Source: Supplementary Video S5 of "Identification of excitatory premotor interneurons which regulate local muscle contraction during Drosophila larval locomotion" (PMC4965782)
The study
The authors look for interneurons of the larval ventral nerve cord that take part in crawling. They use calcium imaging, anatomy and optogenetic activation to study two segmentally repeated types, called CLI1 and CLI2.

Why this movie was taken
It is one of a set of whole-animal activation tests, alongside a no-Gal4 control and larvae with CLI1 alone or both types targeted. Here a CLI2 split-Gal4 line (which of three is not stated) drives the red-light-gated channel CsChrimson. An intact third-instar larva, fed all-trans retinal, moves freely on agar under a stereomicroscope. The view is a single greyscale panel with the larva bright; no fluorescent reporter is shown. The protocol was 20 s without light, 20 s of 660 nm light, then 20 s without, recorded at 15 or 30 frames per second. How much of this the clip covers and its playback speed are not stated; the two frames seen have no clock, scale bar or light label.

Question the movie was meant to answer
Does activating CLI2 neurons change the larva's movement, posture or body shape, and if so how and when?

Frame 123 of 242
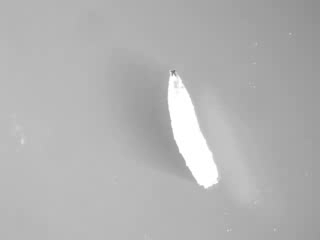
The animal is an intact third-instar larva, a soft tube whose segmented body-wall muscles work against fluid-filled body contents, so that a segment shortens when its muscles contract and is stretched again when they relax. Motor neurons in the ventral nerve cord drive those muscles. In normal forward crawling, interneuron circuits pass excitation from one segment to the next, so a contraction wave runs from tail to head. CLI2 neurons repeat along these segments, and here they carry CsChrimson, a cation channel that needs the fed retinal and depolarises them in red light. If they excite motor pathways, segments should shorten; if they suppress them, the body should slacken or stall.

Until now the larva has been crawling in near darkness: its length rose and fell by about 13% in three full strides, each lasting about 34 frames. This is the first brightly lit frame, so the 660 nm stimulus has almost certainly just come on, although no label says so. It catches the larva nearly straight but at the short point of its stride, about 14% below its recent longest. It is neither curled nor shorter than its own normal range. This gives a baseline: a further stride alone would keep the body near this length or lengthen it, whereas forced muscle contraction would take it below. Saturation of the bright body hides internal segment boundaries, so a local contraction could be missed.

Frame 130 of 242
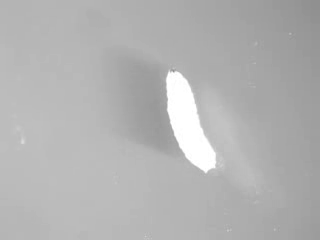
The larva is now shortening along its long axis, starting two or three frames after the light came on. It contracts mostly in the last few frames: the tail is drawn toward a head that does not move, and the body loses about an eighth of its length. Contracting longitudinal muscles probably pull the segments together while the front end acts as an anchor. The front loses its taper and becomes broad and blunt, and the mouthparts are partly hidden, so the head and thoracic segments are probably telescoping inward. Fluid pushed forward from a contracting rear could also widen the front. A gentle bend suggests slightly unequal shortening on the two sides.

Forward crawling also begins with the tail drawn in, so this could have been an early part of a stride. But the larva was already at the short point of its stride, and by now it is clearly shorter than at any time while crawling in the dark. The front changes along with the rear, and no narrow wave is visible. A widespread contraction added to the stride therefore fits better, as expected if CLI2 excites motor pathways, though a startle response to the light could start in the same way.

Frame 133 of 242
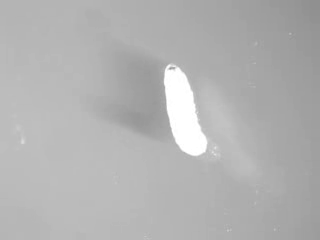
The larva is still shortening from the rear. Its tail is pulled forward quickly at first and then more slowly, while the head advances only slightly, so the body loses roughly another eighth of its length. Ten frames after the light came on, less than a third of a dark stride, it is about a fifth shorter than at onset, well below its crawling range. The tail loses its notched outline and becomes a smooth, broad dome. Posterior longitudinal muscles are probably contracting strongly, pushing body contents forward and widening the rear. A longer, darker shadow beside the rear suggests that this end has thickened or lifted off the agar; the light level has not changed since onset. Finer scalloping along the inner side of the bend probably marks folding of compressed segments.

The mouthparts are clearer and sit just behind the front edge, so the head may have tilted or pulled its hooks inward. In other work, each stride includes a piston phase in which tail and head move together and body length stays almost constant (PMC9199175). Here the tail has come far forward while the head has barely moved, so this is not a normal piston phase. Still, only re-extension, or its absence, can show whether the contraction is sustained.

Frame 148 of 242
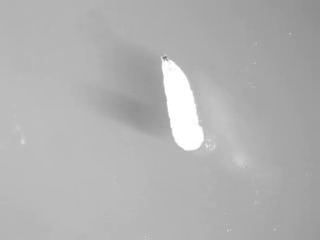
The larva briefly re-extends its front end while its rear stays contracted. The head pushes forward in the first five frames or so, narrowing back to a taper and recovering about a tenth of the body length. Extension then stops: the head shifts slightly to one side and draws back a little, the tail creeps forward, and the body ends only a few percent longer than it began, still far below its dark crawling range.

Anterior segments probably relaxed and were filled by fluid pressed from the contracted rear. The dark mouth hooks, hidden behind the rim during the push, now protrude at the tip, perhaps probing or gripping the agar. The push comes somewhat earlier than the next head extension of the crawling rhythm was due, so the crawling circuit may still be running and the stride that was under way may be finishing at the head.

In a completed stride, rear segments would lengthen again as the wave moves headward. Here the posterior remains a broad dome with scalloped flanks, and no travelling constriction is visible, which favours sustained muscle tone while the light stays on. CLI2-driven excitation could cause this; a light-triggered pause alone would not explain a body this short.

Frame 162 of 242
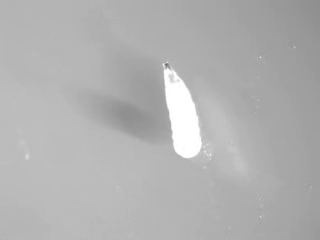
The larva takes a small forward step while its trunk stays contracted. First the tail creeps forward as the mouthparts sink behind a rounded front edge, and the body loses about 6% of its length. Then, within about four frames, the head pushes out as the front segments narrow, and the loss is recovered. The front movement is probably head-retractor shortening followed by release, with fluid pressure from the tense trunk driving the head back out. The grey patch that appears behind the mouthparts during re-extension is probably part of the pharyngeal skeleton showing through stretched, thinner tissue, though a slight head tilt could also expose it.

Measured against marks on the agar, both ends finish about 5 to 6% of a body length farther forward, so the apparent backward drift of the animal is not backward crawling. The rear slims a little but stays a smooth dome with scalloped flanks.

The mobile head and the tail-then-head order argue against complete paralysis and suggest a weak crawling cycle on top of sustained trunk tone. CLI2 excitation could hold that tone while the light is on, but with no segment boundaries visible a travelling wave cannot be confirmed.

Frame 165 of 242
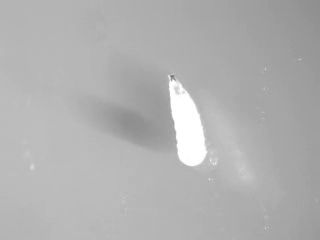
The larva starts to shorten again from the rear, with its head holding its place on the agar. Relative to marks on the agar, the mouthparts stay put while the tail creeps forward, so the body loses about 4% of its length; the apparent backward slide of the whole animal is shared by the marks. The mouth hooks stay extended and show more clearly as a small dark fork, so they are probably gripping the agar as a front anchor while posterior longitudinal muscles pull the tail in. A small corner on one rear flank lies where the body meets a moist patch on the agar, so it is probably surface fluid rather than a segmental fold.

The front keeps its taper, so this shortening is more local than the first contraction. The trunk is therefore not locked at a fixed length. Tail-first pulling could be the next weak step, or a further rise in CLI2-driven tone under the continuing light; a headward wave and head advance would support the step, but neither is visible yet.

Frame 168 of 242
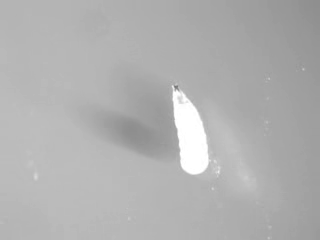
The larva keeps shortening slowly, by another 2 to 3%, with its front end still serving as an anchor. Once the drift shared with the agar marks is discounted, the tail edges forward while the mouthparts stay almost in place, perhaps drawn back very slightly. The forked mouth hooks remain extended and the grey patch behind them stays exposed, so the head has not retracted as it did earlier. The flank just behind the head looks slightly fuller on the outer side of the bend. Body contents pressed forward by posterior muscle contraction could cause this, as could some shortening of the anterior segments themselves.

The tail is separating from the moist patch on the agar, which confirms that the rear itself is being drawn in rather than the view sliding.

Such slow tail gain without head advance or a travelling constriction fits rising trunk tone, possibly CLI2-driven, better than a brisk stride, but a weak or stalled stride remains possible.

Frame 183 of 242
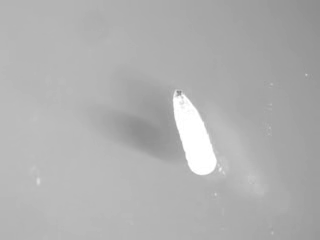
The larva pauses, then shortens further while its head stays planted. Length barely changes at first; over roughly the last ten frames, the tail draws steadily forward and the body loses about 3 to 4%. The apparent backward shift of the head matches that of the agar marks, so the mouthparts have held position.

The tail also swings toward the outer side of the bend, making the body straighter. Longitudinal muscles on the outer side probably contracted more, evening out left-right tone, though relaxation on the inner side could do the same. The mouth hooks change from a forward fork to a compact cross behind a pale rim, and the grey patch behind them becomes smaller and broken up. The head tip is therefore probably withdrawing slightly or tilting as front segments compress.

The trunk shortens gradually, without a travelling constriction or head advance, and is now more than a quarter shorter than when the light came on. That fits tonic contraction of many segments, which CLI2 activation could drive; the continuing light makes this plausible, but the images report muscle length, not neural activity.

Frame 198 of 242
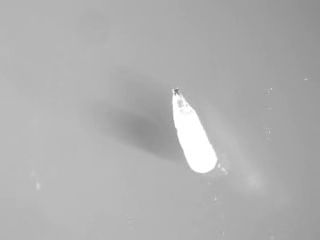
The larva takes a small step forward: its head extends first, then its tail catches up. Measured against the agar marks, the head advances over about the first eight to ten frames while the tail barely moves, and the body lengthens by roughly 6%. The head then holds its place, the tail is drawn in, and that gain is lost again. Both ends finish about 7% of a body length farther forward, with almost no net change in length.

Anterior segments probably relaxed and were filled by fluid from the tense trunk, since the front narrows and the grey patch behind the mouthparts reappears. The mouth hooks then push from behind the pale rim to the very tip, where they probably grip while posterior longitudinal muscles shorten.

The larva can therefore still alternate anchoring and pulling, so its contraction is not purely tonic. Yet the trunk stays short, the step is small and no travelling constriction is visible, so weak crawling on top of raised tone seems likely. The light is still on, so this stepping is happening during the stimulus and is not a recovery from it.

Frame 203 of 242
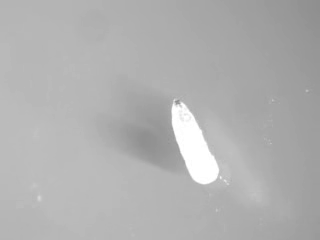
The larva holds its place and keeps its short length while its front segments fill out. Both ends move with the agar marks to within about 1% of body length, so the small step has not yet been followed by another, and the tail has stopped gaining on the head.

The tapered front becomes broader and rounder, gradually at first and most clearly in the last frame. The mouth hooks then change from an open fork to a compact cross, and the grey patch behind them breaks into a mottled ring. Head retractors have probably begun to pull the tip inward, or the head is tilting. The rear looks slightly slimmer, so fluid pressed forward from the tense trunk may add to the front's width.

The hooks and patch looked much like this just before the last small head advance, so this may be the reset of a slow, repeating head cycle. No travelling constriction is visible and the trunk does not re-extend, so raised tone persists; CLI2's role remains unresolved.

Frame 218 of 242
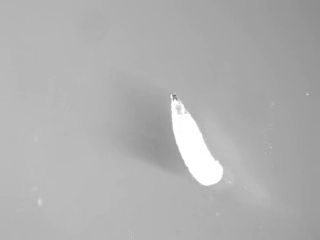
The larva re-extends its head after drawing it in, completing the reset suggested at the last frame. The mouthparts first sink behind a pale, rounded rim, then the head pushes out quickly and narrows to a taper, with the hooks at the tip and the grey patch behind them exposed again. Against the agar marks, the head gains about a tenth of a body length and the tail only a few percent, so the body lengthens by nearly 10%. Head retractors probably relaxed while fluid pressure from the trunk drove the tip out.

The head then holds still while the tail swings toward the inner side of the bend. A shoulder forms on that rear flank and moves with the body, so it is probably a compressed segmental fold, produced by stronger longitudinal contraction on that side.

The repeated head cycle supports weak crawling or probing over a contracted trunk. The rear remains broad, with no travelling constriction visible. The light is still on, so CLI2 activation can account for the tone, but the rhythm of the head may come from crawling circuits that keep running despite it.

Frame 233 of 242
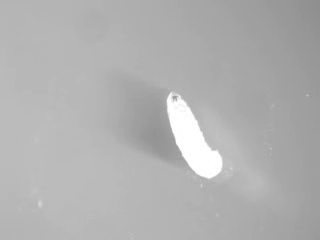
The larva completes the catch-up half of another small step: its tail is drawn in while the head holds, and then its front shortens. Measured against the agar marks, the tail moves forward by roughly 8 to 9% of body length, mostly in the first three frames, with a smaller pull near the end. The mouth hooks keep their place through the first pull, so they are probably gripping the agar while posterior longitudinal muscles shorten.

The mid-body flanks then become scalloped, and a few frames later the front fills out. The hooks end behind a pale rim and the grey patch fades, which suggests head retraction, fluid pressed forward, or both. This tail, mid-body, front order hints at a slow headward spread of contraction, which strengthens the case for weak peristalsis, although no clear constriction travels.

The rear stays broad, its inner shoulder now a sharper notch, so local muscle tone there probably remains high. The cycle repeats under the continuing light without full re-extension, as expected if raised tone limits each stride rather than abolishing it.

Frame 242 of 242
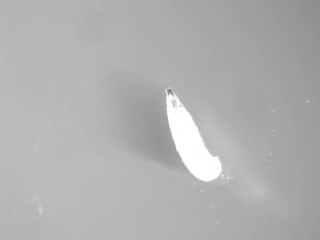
The larva pushes its head out again, adding another small front-end step while its rear stays contracted. Measured against the agar marks, the head gains about 11% of body length and the tail only about 3%, so the body lengthens by 7 to 8%. Most of the advance is over by frame 239, after which the head holds. The front narrows, the hooks reach the very tip and the grey patch reappears behind them. Anterior segments probably relaxed and were stretched by fluid pressed from the tense trunk.

This extension follows the tail, mid-body, front sequence, supporting weak forward strides rather than isolated probing. The inner flank smooths slightly, but the rear keeps its notch and broad dome. Even at this extended point the larva is about a sixth shorter than when the light came on, and shorter than at any moment of its dark crawling.

The clip ends with the light still on, so recovery after the stimulus is not shown. Shortening that begins within a few frames of onset and lasts to the end fits CLI2-driven muscle tone, with reduced strides continuing on top.

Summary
The larva crawls by contracting segmented body-wall muscles around fluid-filled contents: contracting segments shorten, and pressed fluid stretches relaxed ones. Motor neurons drive the muscles, and interneuron circuits pass excitation headward. Here CsChrimson should depolarise CLI2 neurons in red light.

For the first 122 frames the larva crawls in near darkness, its length cycling by about 13% in strides of about 34 frames. The view brightens abruptly at 123, almost certainly the 660 nm onset, and stays bright to 242. The larva is then at the short point of its stride. Within two or three frames its tail is drawn in, and by 133 it is about a fifth shorter, below its whole crawling range. The front re-extends partly by 138, but the rear stays a broad dome. The trunk shortens further to 183, more than a quarter below its onset length. Small steps continue on top: the head pushes out at about 133–138, 155–159, 187–192, 206–211 and 233–239, with the tail drawn in between. At 242 the larva is still about a sixth shorter than at onset. It therefore probably combines raised muscle tone with weak forward crawling; no clear travelling constriction is visible. Frame numbers serve as times because playback speed is unknown. Third-instar strides take about 1.1 s in other work (PMC9199175), so the lit part may last roughly 4 s.

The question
Yes for this larva: movement, posture and body shape change at light onset. Shortening begins within a few frames, is deep within ten, and lasts for the whole lit period. It goes beyond the stride that was under way, because the body was already at its stride minimum. The rear broadens, and small steps replace full re-extension. The larva is neither slack nor completely paralysed. This fits CLI2 exciting motor pathways, directly or through other neurons.

The paper's no-Gal4 control larva also draws its tail in and holds its head briefly at onset, but it was in an extended phase; it then keeps striding, and its length range in light matches its range in the dark. Light alone can therefore explain a brief hesitation, but not the lasting shortening. The CLI1 larva also shortens, with a bent head, and the larva with both types targeted shortens most. These are single larvae. Light offset is not shown, so reversal is untested, and the images do not report CLI2 activity or show which other cells the line might label.

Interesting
1. The rhythm survives the contraction. Head pushes come every 19 to 32 frames in light, no slower than the dark strides, but each gains only about 7 to 11% of onset length, against about 20% per stride in other work (PMC9199175). Raised tone may limit stride size without stopping the rhythm. I am confident of the movement, not of the cause. Muscle calcium imaging, with light restricted to chosen segments, could test this.

2. The rear bends and notches on one flank (218–242), so longitudinal contraction is probably unequal between sides. Uneven CsChrimson expression or ordinary steering could explain it. Confidence is moderate; compare left–right expression with bending direction across larvae.

3. A second, darker shadow forms beside the rear as it contracts (131–133), persists through 203 and merges later. The light level is steady after onset, so the body has probably changed height: its outline loses about a quarter of its area with little gain in width, as expected if it thickens vertically or lifts its tail. Confidence is moderate. Side-view filming would separate these, and could show whether the rear loses grip during contraction.

